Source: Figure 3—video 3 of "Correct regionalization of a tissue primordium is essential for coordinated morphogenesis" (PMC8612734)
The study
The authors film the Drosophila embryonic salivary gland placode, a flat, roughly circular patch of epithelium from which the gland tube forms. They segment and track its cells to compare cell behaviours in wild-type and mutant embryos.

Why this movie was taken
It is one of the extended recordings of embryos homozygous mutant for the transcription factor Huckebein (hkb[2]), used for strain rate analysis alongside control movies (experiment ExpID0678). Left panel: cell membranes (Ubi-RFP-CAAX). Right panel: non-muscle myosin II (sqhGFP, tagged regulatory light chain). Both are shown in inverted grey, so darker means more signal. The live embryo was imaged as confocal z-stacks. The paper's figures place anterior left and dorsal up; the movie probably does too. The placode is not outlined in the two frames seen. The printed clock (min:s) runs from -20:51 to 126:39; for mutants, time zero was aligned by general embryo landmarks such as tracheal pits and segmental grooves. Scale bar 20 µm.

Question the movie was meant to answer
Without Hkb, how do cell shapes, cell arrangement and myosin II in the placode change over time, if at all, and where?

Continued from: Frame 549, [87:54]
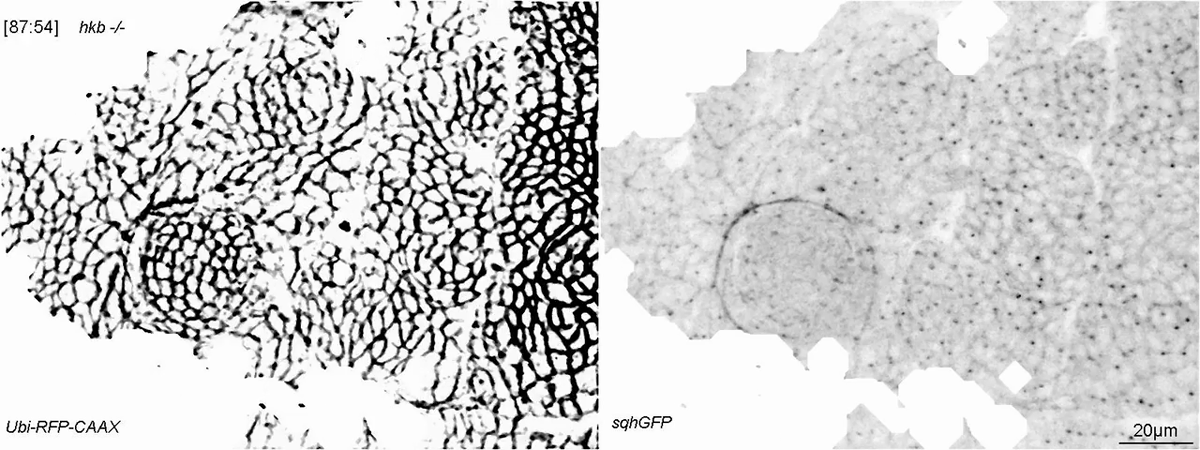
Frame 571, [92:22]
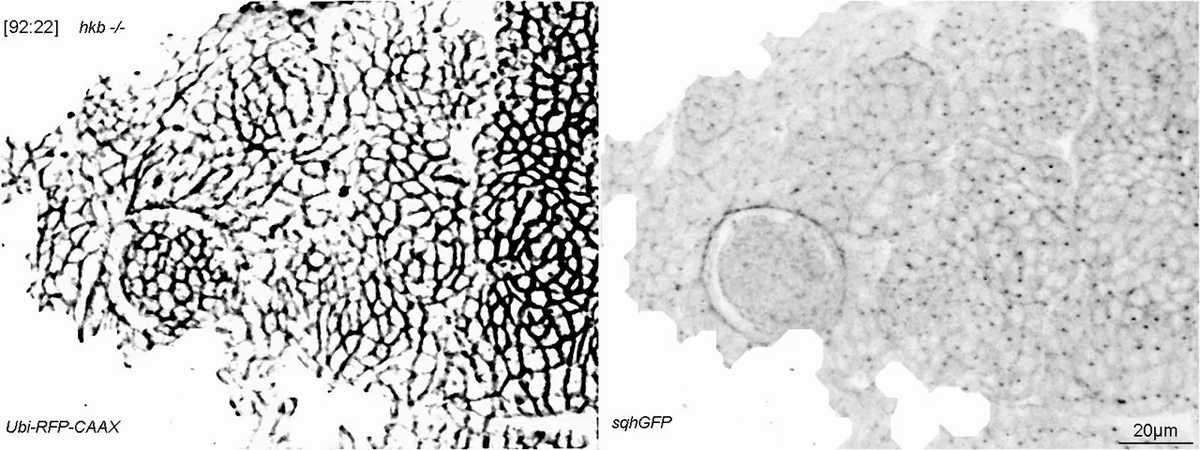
The mutant placode is now bending as a unit: its rim is parting from its centre, so the hint of inward movement in my last note looks more real. The thin anterior gap just inside the cable widens steadily into a crescent that curves over the dorsal side and is pale for both membrane and myosin. The cells there have probably tilted steeply or dropped below the imaged layer, forming a circumferential groove around a central plug of apices. Real separation of cells is unlikely, but a cross-section would be needed to show the fold.

The cable ring now closes quickly, by about a tenth in 4.5 min, to roughly 38 µm across, where the previous tenth took half an hour. Placode cells visible at the surface fall from nearly 90 to about 50. Those left look more rounded than row-like. Myosin loses its dense anterior-dorsal stretch and lines the rim more evenly, including posteriorly, which fits ring-wide tension. Medial myosin stays diffuse. The groove is deepest-looking anteriorly, opposite the normal dorsal-posterior start, and no narrow pit opens. Without Hkb, folding therefore seems delocalised rather than absent.

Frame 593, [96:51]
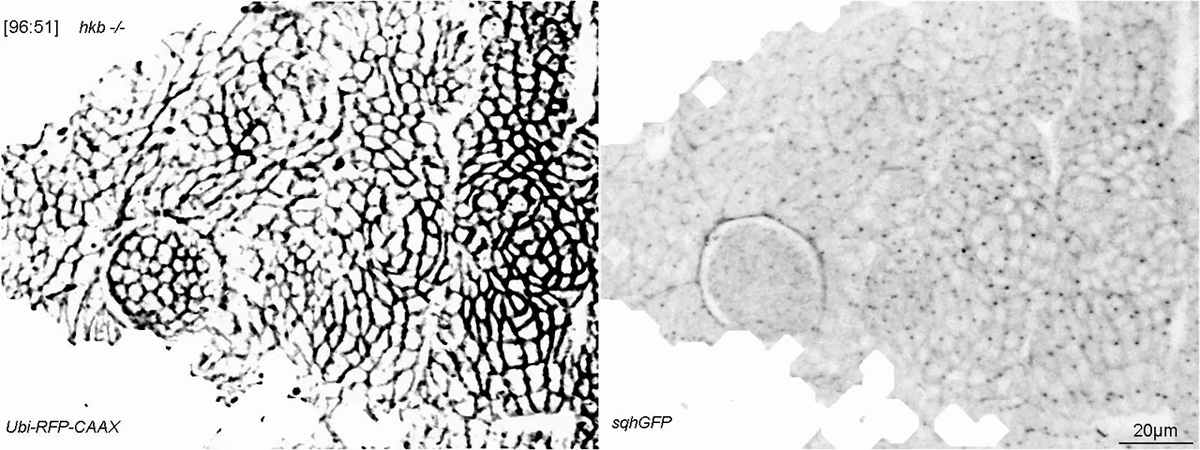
The mutant placode is being cinched by its myosin ring, which narrows by a little over a tenth from anterior to posterior, to about 34 µm, while staying smooth. It closes at about 1 µm per minute, the same pace as in the last interval. The pale anterior crescent, which I described as widening, now thins to a more even rim around the dorsal and anterior sides. The ring and neighbouring ectoderm are therefore probably closing in on the central plug, although tilting of the imaged layer could also narrow the gap.

The plug cells look rounder, with bolder outlines, and not smaller. They may now be cut slightly below their apices as the plug sinks, so their size here is a poor measure of apical constriction. Myosin remains diffuse over them and lines the posterior rim about as clearly as the anterior, consistent with shared hoop tension. No off-centre pit opens.

In the next segments posterior, two ectodermal cells round up side by side among whorled neighbours, probably entering mitosis, and the intersegmental cleft looks sharper.

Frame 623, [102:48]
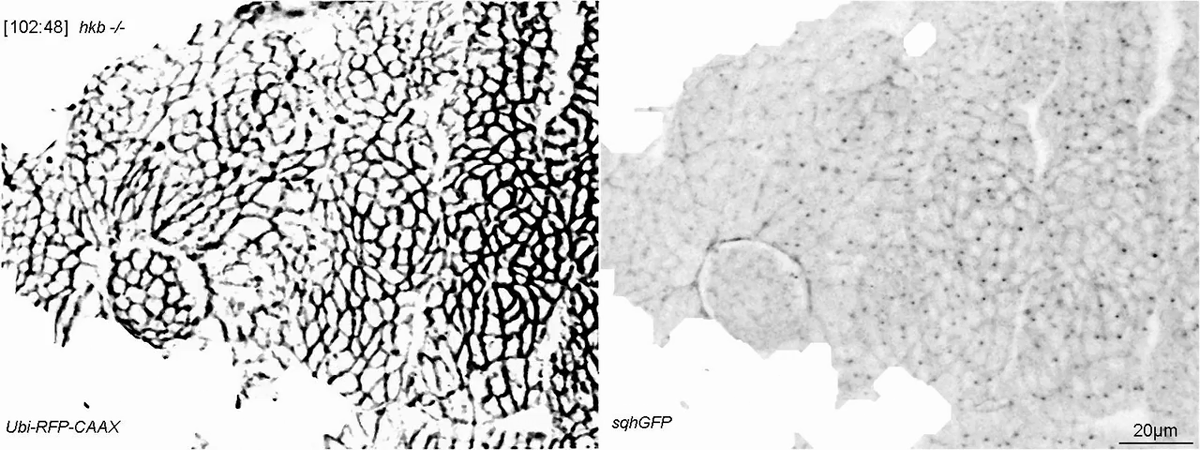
The mutant placode keeps cinching inward and is now visibly dragging its surroundings with it. The myosin ring narrows by nearly another tenth from anterior to posterior, and its dorsal edge moves ventrally. Ectodermal cells dorsal and anterior to it stretch into a clearer radial fan converging on the anterior-dorsal rim, where thin myosin-lined junctions run outward from the cable. This alignment supports neighbours being pulled as the ring closes, though shear from wider tissue movement could add to it.

The pale crescent inside the cable thins anteriorly and widens on the dorsal-posterior side. My reading that the groove was deepest anteriorly therefore no longer holds: the plug is probably tilting or sinking unevenly, although a shift in the imaged layer could mimic this. Although this is near the normal starting side, no narrow pit or myosin focus forms there. Medial myosin stays diffuse, and the plug's cells remain rounded, so the ring probably contributes much of the bending.

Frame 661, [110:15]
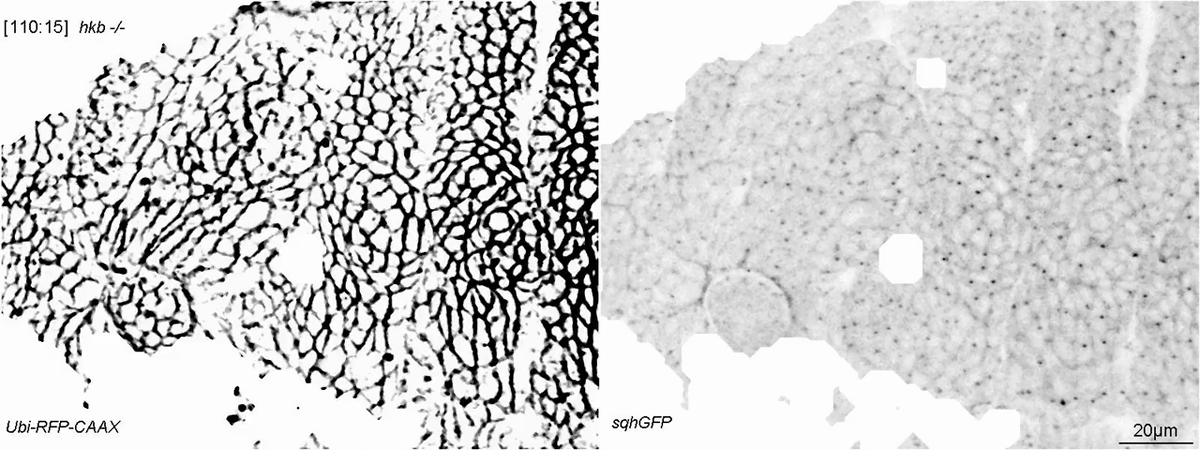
The mutant placode keeps closing: its myosin ring narrows by roughly a fifth, from about 30 to 23 µm from anterior to posterior, as its dorsal edge moves further ventrally. At nearly 1 µm per minute this is close to the pace of the past 20 min, so closure is steady rather than pulsed. Dorsal ectodermal cells remain drawn out in long, parallel files that now reach almost to the plug, as expected if the surface sheet is being pulled in to cover the sinking placode.

The dorsal-posterior crescent thins midway and is nearly gone by the end, so the widening in my last note was transient and did not mark a lasting inward site. Fewer plug cells remain visible. They have probably passed below the imaged layer, although the ventral side is now cut off by the edge of the imaged region.

The rim stays smooth, but its myosin becomes uneven: it weakens along the anterior and anterior-dorsal sides and persists on the dorsal-posterior side. The anterior rim may carry less myosin or dip with the fold, so falling tension cannot be inferred. Medial myosin remains diffuse, and no narrow off-centre pit appears. Farther posterior, round ectodermal cells persist among whorled neighbours, probably in mitosis.

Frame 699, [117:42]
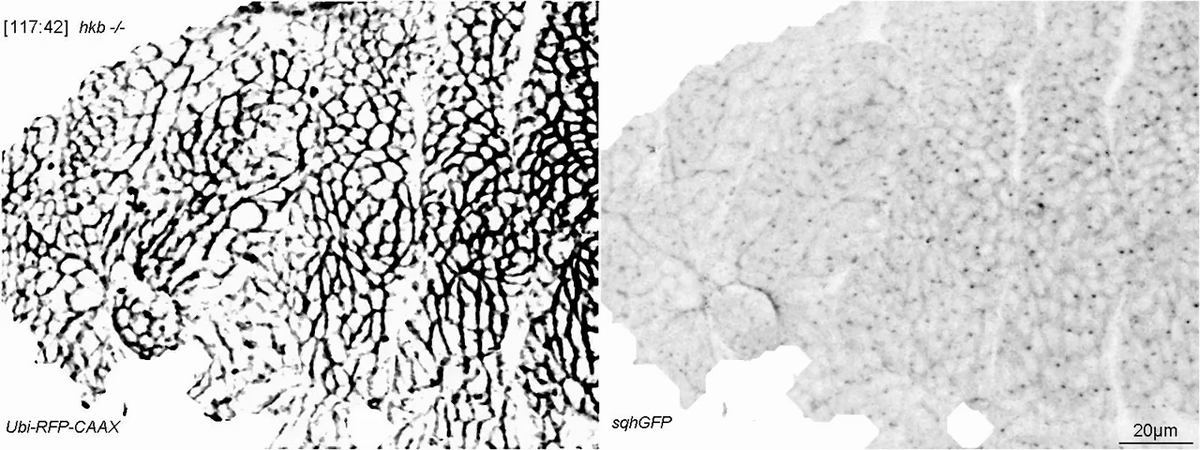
The mutant placode keeps closing, with its remaining myosin cable concentrated on one side. The ring narrows by roughly another fifth, to about 18 µm from anterior to posterior. Myosin builds along the dorsal-posterior rim into a dense arc, while the anterior rim fades almost to the level of the surrounding ectoderm. A uniform purse-string therefore no longer describes the late closure well, unless the anterior cable has dipped below the imaged layer. At the anterior-dorsal corner, long myosin-lined junctions running out into the ectoderm meet the ring in a star-like vertex, suggesting that neighbouring tissue is coupled to the rim there. In wild type, parasegment-boundary cables contribute to the placode ring (PMC3562440), so these lines may be such boundaries, though no marker here shows it.

The plug's small cells stay rounded inside a pale dorsal gap, under diffuse myosin with no dominant focus. The dorsal-posterior arc lies near the normal starting side, but it marks the boundary rather than constricting apices, and no narrow pit opens. The whole placode is therefore probably sinking within a closing ring.

Farther posterior, a large round ectodermal cell gives way to smaller cells early on, probably by division, and the neighbouring intersegmental cleft becomes more distinct.

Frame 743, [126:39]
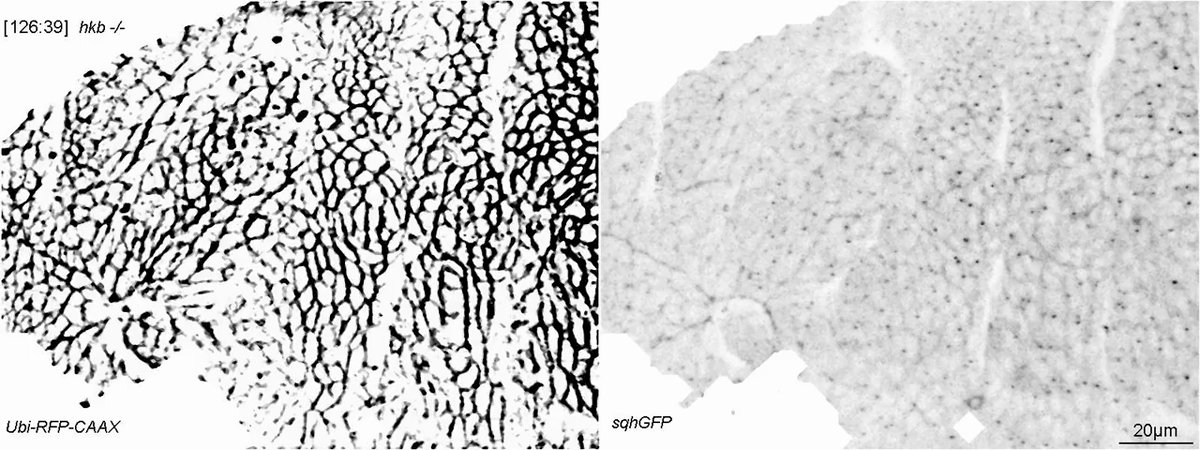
The mutant placode has nearly disappeared beneath its closing ring, and the surrounding ectoderm is being drawn over it. The ring narrows again by roughly a fifth, to about 15 µm from anterior to posterior, a little more slowly than before, as its dorsal edge shifts ventrally. Ectodermal cells now converge on the anterior-dorsal vertex in a sharper star, and only a small plug of placode cells remains visible. A pale gap opens along the plug's anterior side, so the fold is again most open on the side opposite the normal start.

The dense dorsal-posterior myosin arc weakens unevenly but remains the clearest part of the rim, while the anterior rim stays near background. The rim may be dipping below the imaged layer or losing myosin. Medial myosin stays diffuse, and no narrow off-centre pit appears, although the ventral side is cut off. Over the recording, the mutant thus assembled a cable and constricted apices, but sank late and broadly, consistent with Hkb focusing where folding starts. A few early divisions inside the placode may also have contributed.

Posteriorly, ectodermal cells form long dorsoventral files and the intersegmental clefts extend, probably through separate segmental morphogenesis that could also deform the placode's surroundings.

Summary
The salivary gland placode is an epithelial patch that becomes a tube when myosin II narrows its apices and tensions its boundary. In this hkb mutant it began flat at -20:51, without an obvious pit or mature cable. By 16:23 small apices and a fine myosin mesh marked the patch, and by 40:13 a strong but incomplete boundary arc ran along its anterior, dorsal and posterior sides, with the smallest apices central to anterior. Meanwhile at least three cells inside the patch divided (02:58, 11:55, 22:21). Median apical area fell from about 15 µm² at 25:19 to 12 µm² at 50:39, then changed little. From about 60 to 88 min the disc narrowed slowly, from roughly 49 to 43 µm. Its cells formed curved rows, while myosin rose and fell at the anterior-dorsal corner. From about 88 min a pale crescent separated the ring from a central plug, probably a circumferential fold, and closure sped up to about 1 µm per minute: the ring was 34 µm across at 96:51 and about 15 µm at 126:39. Neighbouring ectoderm converged on it as its anterior myosin faded and a dorsal-posterior arc remained. The placode therefore probably sank late and broadly, by combined apical and ring tension, though neighbouring tissue may also have pushed.

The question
Partly answered. Without Hkb, placode cells still narrowed their apices and assembled a boundary cable. However, the smallest apices lay centrally to anteriorly, without an obvious dorsal-posterior focus (40:13). Cells later elongated along the rim in curved rows beneath diffuse myosin (73:00), instead of toward a pit. Rapid inward movement appeared only from about 88 min, as a ring closing around a broad plug (96:51 to 126:39). In the study's two control recordings a dorsal-posterior pit with strong local myosin opens within about 18 min of time zero, and a second hkb mutant still shows a broad, ringed disc without a pit at 95 min. This fits Hkb focusing where constriction starts. Abnormal division and cell death in hkb mutant glands have also been proposed to misplace the pit (PMC10869137), and this movie cannot separate the two. Time zero is aligned differently in mutants, so the exact delay is uncertain. Pulsing, intercalation rates and fold depth are not resolved, and ventral tissue is eventually cut off.

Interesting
1. Myosin repeatedly gathers at the anterior-dorsal corner, with junctions running outward (50:39, 73:00, 126:39). The corner may be where the cable couples to another tensile boundary, since wild-type placode cables incorporate parasegment-boundary cables (PMC3562440). The recurrence is clear; the mechanical role is uncertain. Laser cuts of the outside branch, with segment-boundary markers in mutant and control, would test it.

2. Cells inside the placode round up and divide before about 23 min, one of them touching the smallest apices, yet no rounding was evident inside from 73:00 to 78:58, when compact myosin spots had become scarcer there than outside. Placode cells may enter mitosis abnormally without Hkb, as fixed embryos suggest (PMC10869137), and stop later. I am confident of the divisions, less so that they have ceased, because cells dividing below the imaged layer would be missed. Phospho-histone H3 with a placode marker in live-staged mutants and controls would test this.

3. Central cells look larger and rounder at 96:51 (about 16 µm²) than the crowded apices there at 40:13 (about 11 µm²). They may be relaxing after constriction, or be sectioned below their apices, which I think more likely. Confidence in relaxation is low. Tracking a junctional marker in three dimensions would separate these.

